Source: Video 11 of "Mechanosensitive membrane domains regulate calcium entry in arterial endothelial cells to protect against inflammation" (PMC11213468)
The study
The authors culture human aortic endothelial cells (HAECs) in chambers, with or without laminar flow, and use live calcium imaging and staining to study how flow and cell shape relate to signalling in different parts of the cell.

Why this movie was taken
Flow both exerts shear stress and changes cell shape, so the authors wanted to separate the two. Here HAECs were seeded on a line-patterned slide, which makes them elongate along the line, and were cultured and recorded in static conditions, with no flow and no drug reported. The cells express the calcium sensor GCaMP (GCaMP5g plasmid; green, brighter when calcium rises). Single panel: one horizontal line of cells on a dark background. The recording lasts 10 min; the methods give one image every 3 s for calcium imaging, but no clock is printed and the interval between frames of this file is not confirmed. Scale bar 20 µm.

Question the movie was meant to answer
In elongated cells without flow, does the calcium signal change over time, and if so in which cells and where within them?

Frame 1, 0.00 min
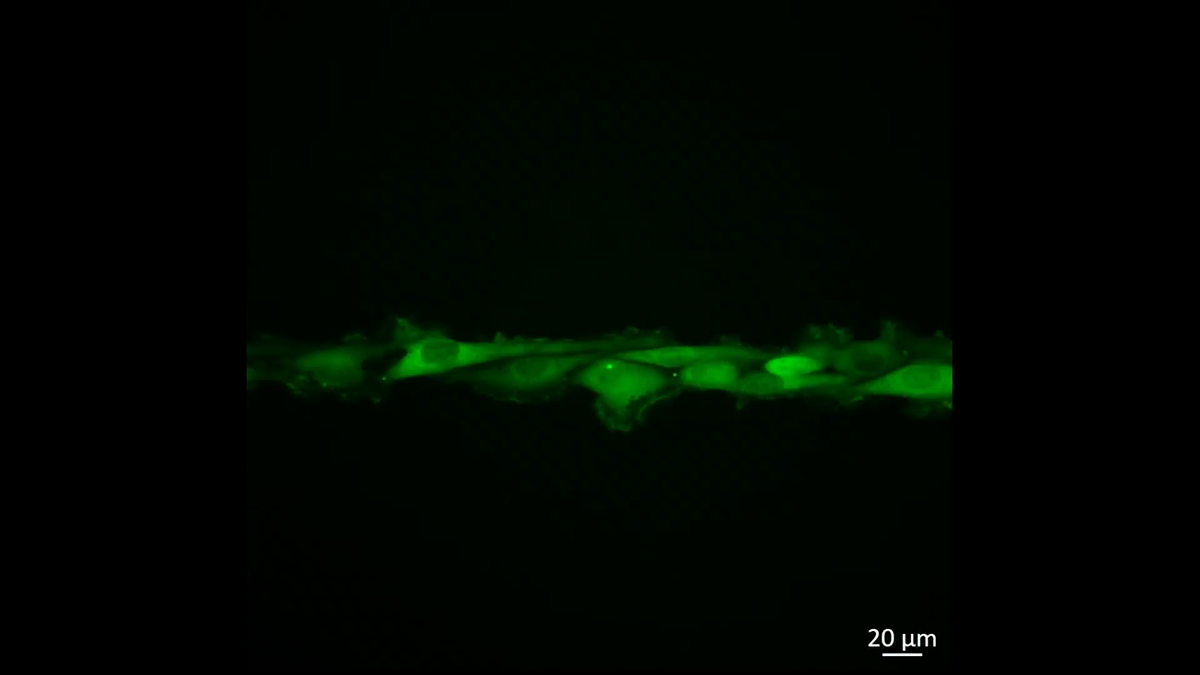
These aortic endothelial cells are confined to an adhesive line, so they stretch along it and stack side by side as long, overlapping spindles, a shape they would normally take under arterial flow. Endothelial cells generally keep resting cytosolic calcium low by pumping it into the ER or out of the cell. Release through IP3 receptors and entry through membrane channels such as TRPV4, Piezo1 or Orai1 can raise it locally or throughout the cell, driving outputs such as eNOS activity. With flow absent, the experiment asks whether elongation alone is enough to support calcium signals, and whether they favour particular parts of the cell, such as its ends.

At this moment most cells carry a smooth, moderate GCaMP signal through the cell body, with no obvious hot spot at a tapered tip. Several nuclei appear as dimmer ovals, probably because the sensor is largely cytosolic. One compact oval, apparently a nucleus or rounded cell body, is much brighter than its neighbours; it could have high calcium or simply more sensor, and a single frame cannot separate these. Thin, ragged protrusions fringe the line, and one central cell bulges past it with a ruffled margin, so confinement is incomplete. The few bright puncta may be sensor aggregates or vesicles; only changes over time will identify signalling.

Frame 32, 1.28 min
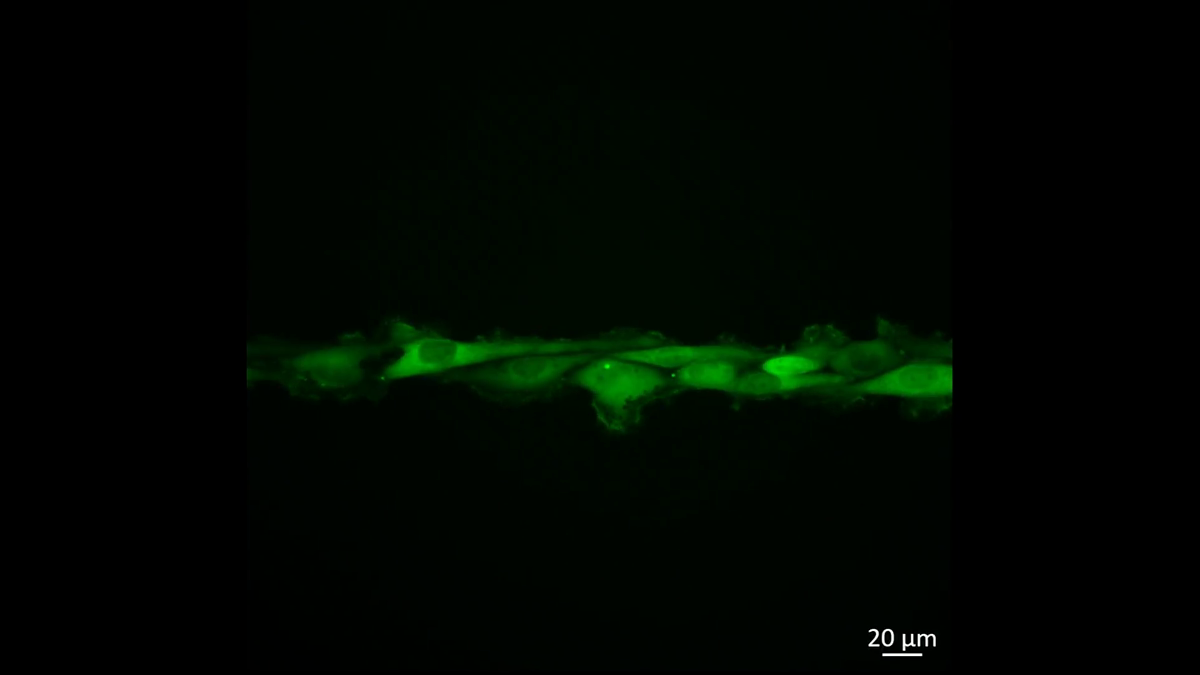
The elongated cells hold cytosolic calcium near a steady level, with no clear wave, whole-cell rise or flash at a tapered end. GCaMP brightness in each cell body stays nearly constant, so pumping and leak are probably close to balance. Elongation has not produced an obvious signal in this first stretch, though a weak or very brief local event could escape notice. The brightest oval and the two central puncta also persist. That fits uneven sensor content, or sensor held in aggregates or vesicles, better than calcium transients, which usually decay within seconds to tens of seconds.

What does change is the cell edge. The central bulging cell remodels its ruffled margin, its thin side fringe shortens and thins, and the border of its thicker body becomes more notched. Other fringes along the line also reshape. Actin turnover and weak adhesion beyond the line probably drive this. The ruffles' brightness may reflect folded, thicker cytoplasm, so it is not by itself evidence of local calcium entry.

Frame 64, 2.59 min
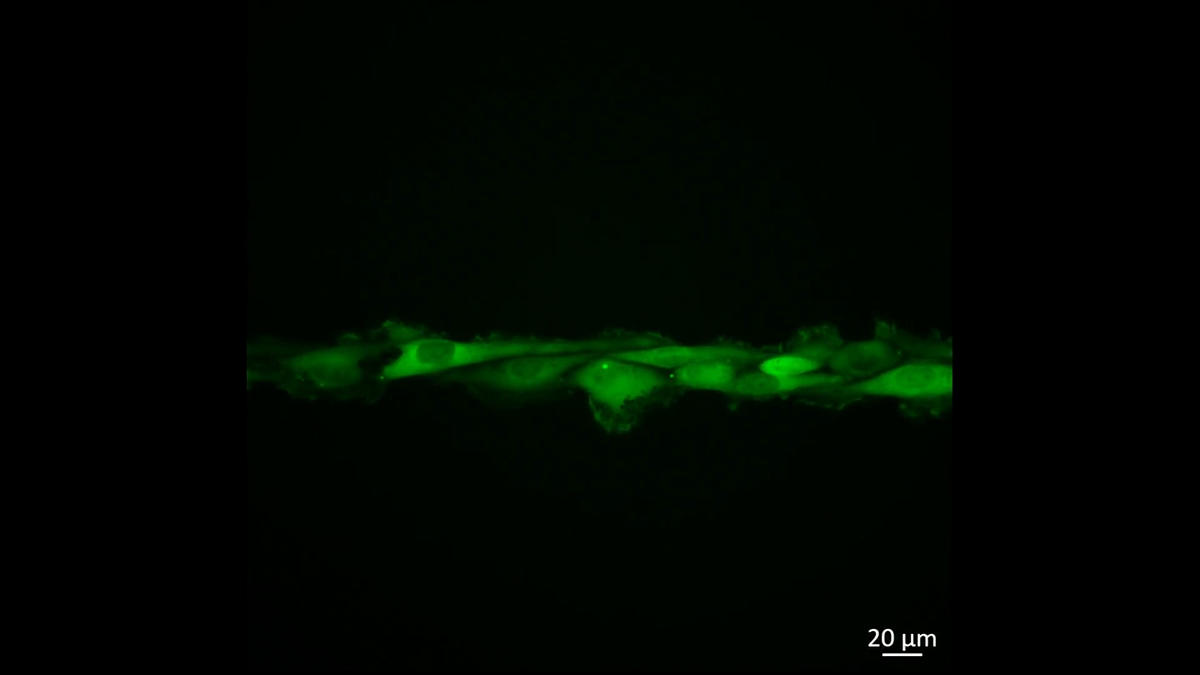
The elongated cells remain at a calcium plateau. GCaMP in the cell bodies, nuclear regions and tapered ends stays nearly level through the interval, and no cell departs from its neighbours with a rise and decay. More than two and a half minutes without a clear transient suggests that, in these cells, elongation without flow is not driving frequent large calcium release. Small signals beneath the membrane could still be missed, because a cytosolic sensor viewed through the whole cell thickness dilutes them. The very bright oval and the two puncta also hold steady, strengthening the case for uneven sensor content.

The cell margins stay active against this steady background. The central cell's lobe rearranges its lacy folds within tens of seconds, yet its tip barely advances, so protrusion and retraction are probably near balance where adhesion beyond the line is poor. This edge turnover proceeds without a detectable whole-cell calcium rise, although local calcium control of actin remains possible.

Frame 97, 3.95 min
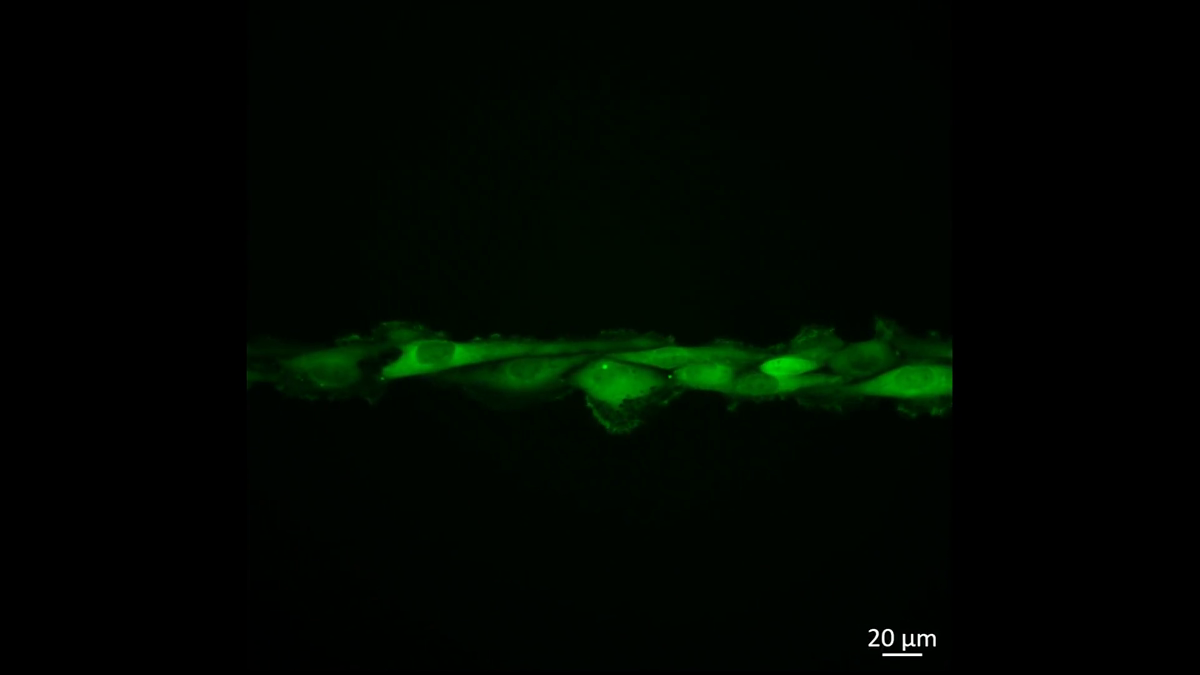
The elongated cells still show no calcium transient: GCaMP does not rise and decay in any cell body, nuclear region or visible tapered end, and no rise passes between touching neighbours. Nearly four minutes without one makes frequent large IP3-receptor release unlikely in these cells, although brief or submembrane signals could still escape detection. The level is not perfectly flat, however. The end cell brightens slowly, by a few percent in this interval, while the cell at the opposite end dims by a few percent. Opposite slow drifts in separate cells fit shifting thickness or focus at least as well as slow calcium change.

The edges remain the most active part. The central cell's lobe has lost some of its inner lacy folds and now shows a thin interior bordered by a beaded rim, while its tip stays almost in place. Its thick cytoplasm also begins to draw back toward the line, by about 2 µm. Probably the folds have flattened or moved to the margin, where actin-driven ruffles keep forming without gaining firm adhesion. Near the right end of the line, one lower fringe dims and becomes less distinct as the neighbouring fringe rearranges its bright patches over tens of seconds. These patches fit shifting membrane thickness better than calcium entry, though GCaMP intensity alone cannot exclude small local signals.

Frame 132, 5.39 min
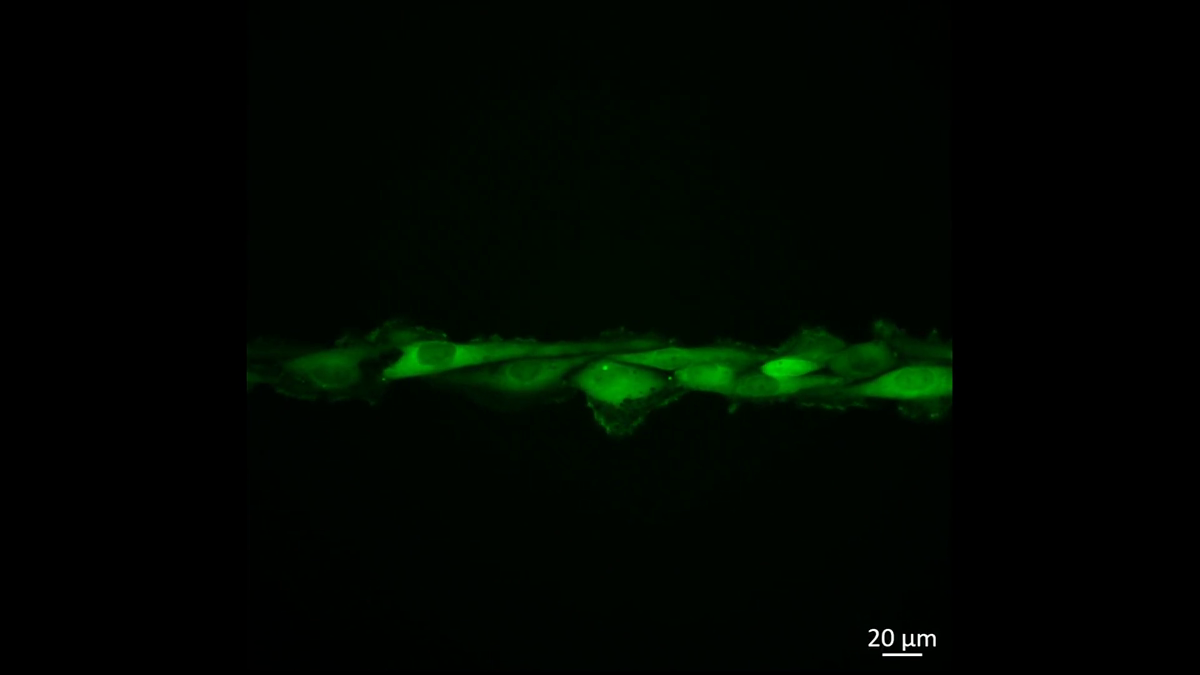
The central cell is slowly gathering its thick cytoplasm out of the lobe, while no cell gives a calcium transient. Its body border has drawn back roughly 3 µm since the start. In this interval the lower part of the body brightens by about 4% as the lobe loses signal, while the two together stay constant. That fits cytoplasm, and the sensor in it, moving from the thin lobe into a thicker body better than a calcium rise. More than five minutes have now passed without a rise and decay in any cell body, nuclear region or visible tapered end, or a signal spreading between neighbours.

Near the right end of the line, the lower fringe that had dimmed becomes prominent again. Scattered bright spots appear along its outer margin, then over roughly half a minute become a broken bright rim nearly parallel to the line. Its earlier dimming was therefore reversible, which fits a ruffle cycle: actin probably folds or thickens the thin edge, packing more sensor into each spot. The slow build-up, with no matching jump in the neighbouring bodies, argues against a calcium flash, though a small, sustained local rise remains possible. The central lobe also looks more triangular, with little net advance, so turnover there still gains almost no ground beyond the line.

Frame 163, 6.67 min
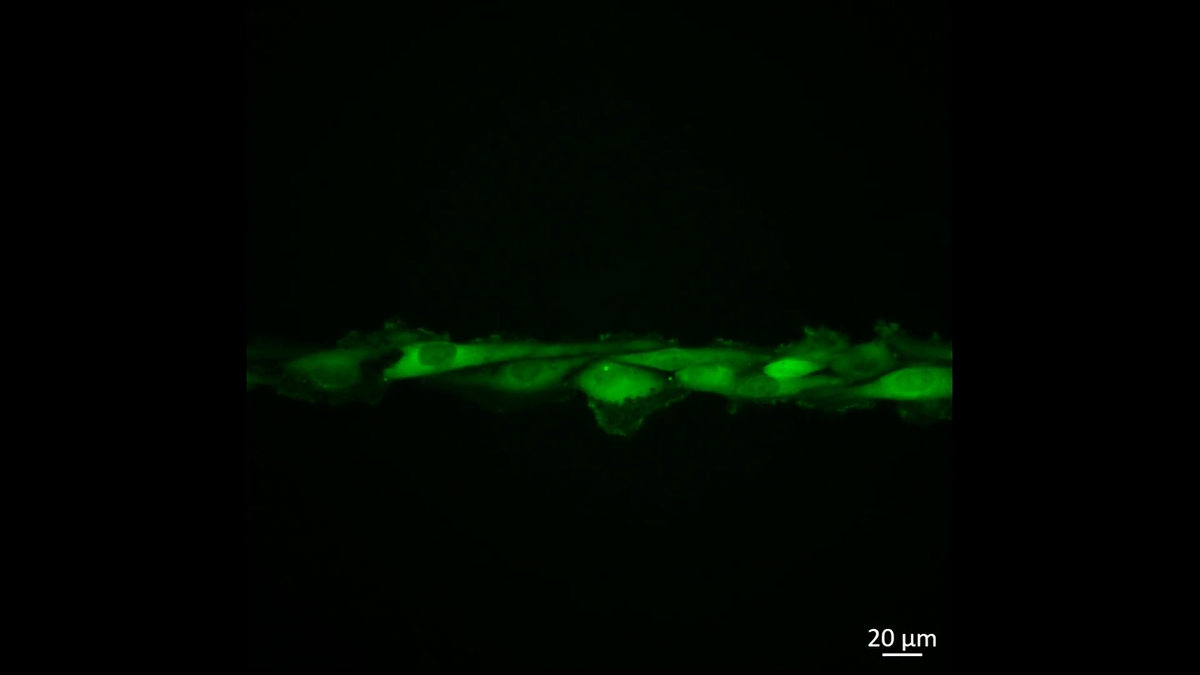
The central cell keeps drawing thick cytoplasm out of its lobe and into its body. The lower body brightens by another 4% or so, the lobe dims slightly, and their combined signal barely changes, so redistribution explains this better than a calcium rise. No cell rises and decays, and most other bodies, nuclear regions and visible tapered ends change by only a few percent. At more than six and a half minutes, elongation without flow has still not produced a clear transient, though faint or very brief local signals could be missed.

The central cell's lobe reverses its earlier sharpening. It stays roughly triangular for most of the interval, then becomes blunt and lacy in the last half minute or less, with its tip at about the same distance from the line. Actin probably keeps rebuilding this edge without the firm adhesion needed to advance.

Near the right end, the end cell's lower fringe loses its outer bright spot while a patch closer to the neighbouring fringe brightens, then weakens. The adjoining cell body holds nearly level meanwhile, which favours shifting folds over calcium spread, without excluding a small local rise.

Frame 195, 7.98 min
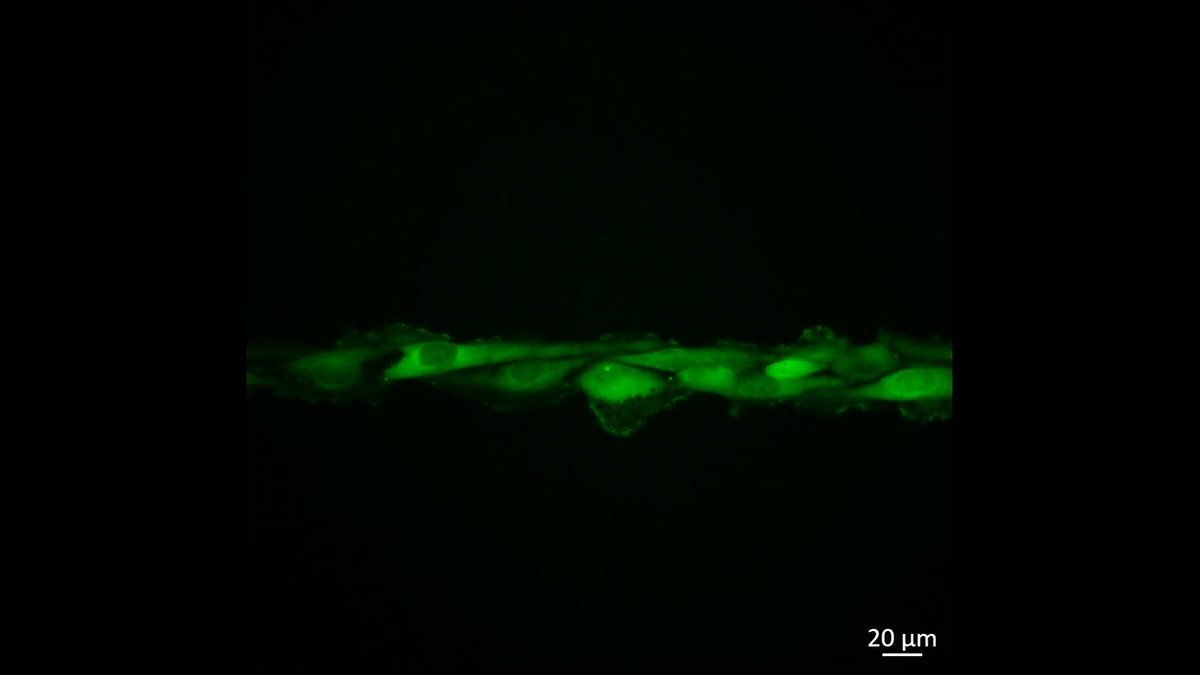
The central cell continues to brighten slowly as it thickens, and still no cell gives a transient. Its nuclear region gains about 6% in this interval and its body border has now drawn back about 5 µm since the start. The combined signal of body and lobe stays nearly constant, which fits gathering of cytoplasm better than calcium entry. The end cell's nuclear region and the brightest oval hold level, and the dim cell above the line brightens gradually. Nearly eight minutes without a clear transient further weakens the idea that elongation alone drives frequent large calcium release here, though brief or submembrane signals cannot be ruled out, nor a slow shift in resting calcium.

The edges keep cycling, each on its own schedule. Near the right end, the end cell's lower fringe rebuilds its bright outer margin, while the neighbouring fringe gathers scattered patches into a thin arc over tens of seconds and holds it. On the opposite side of the line, a tall protrusion gradually shrinks and dims. Opposite changes at separate edges fit local actin-driven ruffling better than a shared calcium signal, although small local rises remain possible. The central lobe's inner folds thin out, leaving a beaded rim, and its tip still gains almost no ground.

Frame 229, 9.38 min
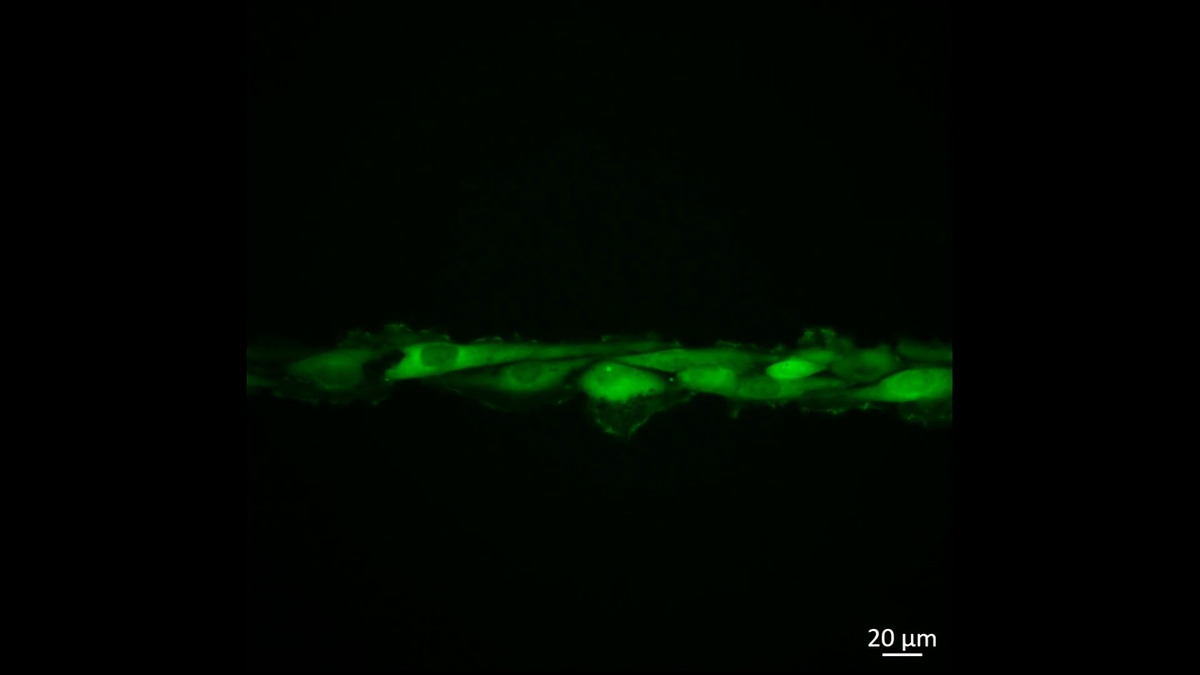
The cells now brighten slowly together rather than firing. The central and end cells gain about 7 to 9% over their nuclear regions in this interval, and most other cells gain a few percent. This creep takes a minute or more, does not decay and does not travel along the line. A few percent shared by most cells could reflect focus or illumination as easily as calcium. The extra gain in the central cell continues the brightening that accompanied withdrawal from its lobe, but redistribution no longer covers all of it, because body and lobe together also gain about 3%. More than nine minutes without a rise-and-decay transient suggests that elongation without flow is not enough to drive frequent large calcium signals here. A slow rise in resting calcium is not excluded, submembrane signals could be missed, and no stimulus here shows that these cells can respond.

The edges continue their separate ruffle cycles. Over about a minute, the central lobe's bright, beaded front fades and its side folds run toward a dim point. The faint outline stays about as wide, so folds rearrange within the lobe rather than its whole sides retracting. Near the right end, the end cell's lower rim breaks up and fades. The neighbouring fringe's arc also breaks up, then spots re-form along its margin. This reversibility again favours actin-driven folding over calcium entry, without excluding small local rises.

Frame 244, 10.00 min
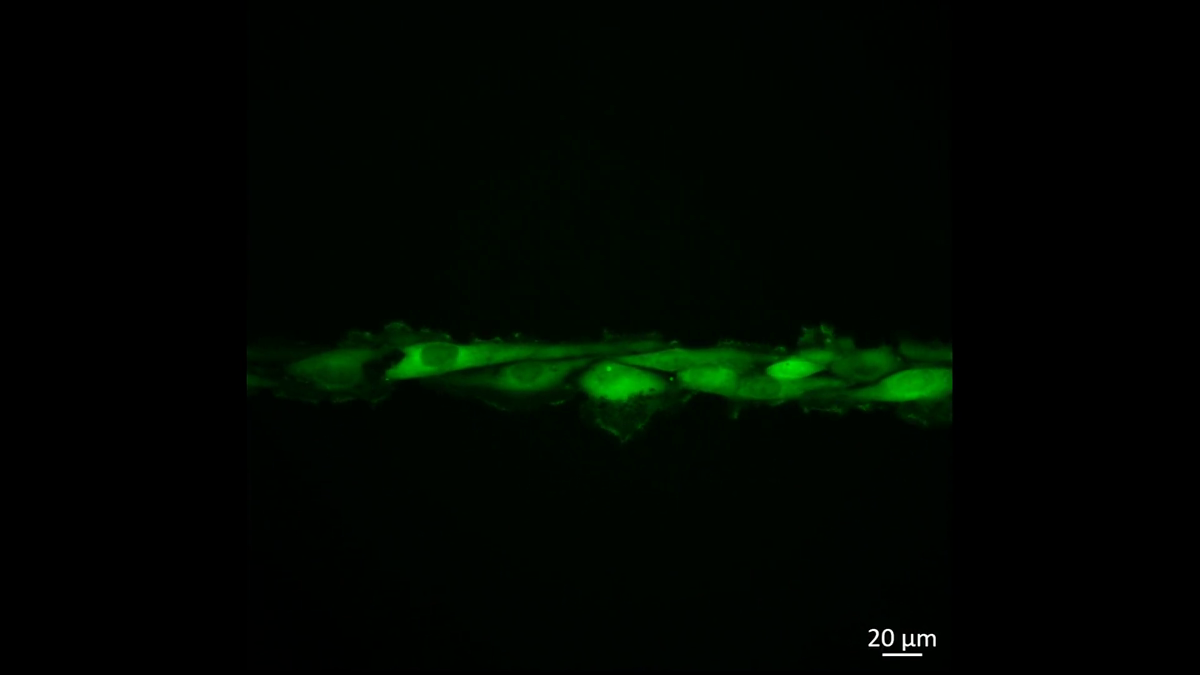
The recording ends without a calcium transient in any cell, but not with every cell at its starting level. The central cell's nuclear region is now more than 20% brighter than at the start, and the end cell's about 20%, whereas the cell at the far end is about 13% dimmer. In the final half minute these levels change by only about 2%, with no flash and no rise passing between neighbours. Over ten minutes, then, stretching along a line without flow has produced slow drift but no rise and decay. Elongated shape alone therefore does not appear to drive frequent large calcium signals, though submembrane signals could be missed, slow change in resting calcium cannot be separated from thickness or focus, and without a flow or agonist response here, the cells' ability to signal is untested.

The central cell's lobe sharpens further. The bright folds along its front break up, and within about half a minute a thin rim runs down both sides to a single point that has moved out by perhaps 2 µm. The lobe's faint outline does not narrow behind it, so actin assembly probably extends the tip while folds realign along the sides. Earlier reversals suggest that such a gain may not last. The absence of any jump in the adjoining cell body again favours membrane folding over calcium entry, without excluding small local rises.

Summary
An adhesive line holds these aortic endothelial cells in an elongated, overlapping row without flow. Resting cytosolic calcium reflects the balance between entry or ER release and pumping, and GCaMP reports departures from it. From 0.00 to 10.00 min, no cell body, nuclear region or visible tapered end gives a clear rise and decay, and nothing spreads between neighbours. Slow drifts do occur: the nuclear regions of the central and end cells brighten by roughly 20 to 25%, while the cell at the far end dims by about 13%. The brightest oval stays within about 5% of its starting level, ending slightly brighter, which fits high sensor content better than repeated transients and gives no sign of bleaching there.

The central cell changes shape most. Its thick cytoplasm draws back about 5 µm from its lobe, mostly between 3 and 8 min. Until about 8 min the body gains signal as the lobe loses it, with little change in their sum. The lobe's margin is lacy at 2.59 min, more triangular at 5.39, blunter with a beaded rim at 7.98, and pointed at 10.00, when its tip has moved out a few micrometres. Near the right end, a lower fringe dims around 3.95 min and rebuilds by 5.39; the end cell's own lower rim, rebuilt by 7.98, breaks up by 9.38. Actin turnover with poor adhesion beyond the line probably drives these cycles.

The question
The movie answers partly. In these elongated cells without flow, GCaMP drifts over minutes but shows no transient in any cell, and no tapered end gives a repeated local signal. Apart from slow drift, local brightness in cell bodies stays within about 10%; only ruffled margins rise and fall by more, up to about 23%. By contrast, flow-aligned cells under 20 dynes/cm2 in the paper's Video 2 give local flashes that can more than double brightness at cell ends within one or two pictures. Both files refresh only about every 15 s, so shorter events could be missed. Elongation alone therefore appears insufficient for frequent large signals here. The slow drift could be resting calcium, thickness or focus; only one short line of cells is seen, and no flow or agonist response shows that these particular cells can respond.

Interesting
First, the ruffles cycle at separate edges on separate schedules without any cell-wide calcium transient. Local Rac and actin activity may run without global rises, yet in U2OS cells store-operated calcium entry supports ruffling (PMC5428229), so small local entry remains possible. I am fairly confident of the cycling, less so of its cause. A membrane-targeted calcium sensor beside a calcium-insensitive red protein and an actin reporter would separate calcium from thickness; Rac or Arp2/3 inhibition should stop the cycling.

Second, the central cell brightens as its cytoplasm withdraws, but after about 8 min body and lobe together also gain about 3%, as most cells do by a few percent. Redistribution plus a shared optical change is my first guess, with moderate confidence; a slow calcium rise is the rival. A ratiometric sensor would decide. The retreating border is scalloped with small dark, rounded gaps, already visible on one side at 0.00 min and spread along most of it by 5.39. They could be macropinosomes or thin areas between folds; fluorescent dextran uptake would test this.

Third, one oval, apparently a nucleus, is much brighter than its surroundings, whereas several other nuclei are dimmer than their cytoplasm. In cultured neurons, nuclear filling by GCaMP accompanies high expression and altered calcium handling (PMC5904127). Confidence is moderate that distribution differs, low on the reason. A nuclear stain, anti-GFP staining and an ionomycin calibration would test it.

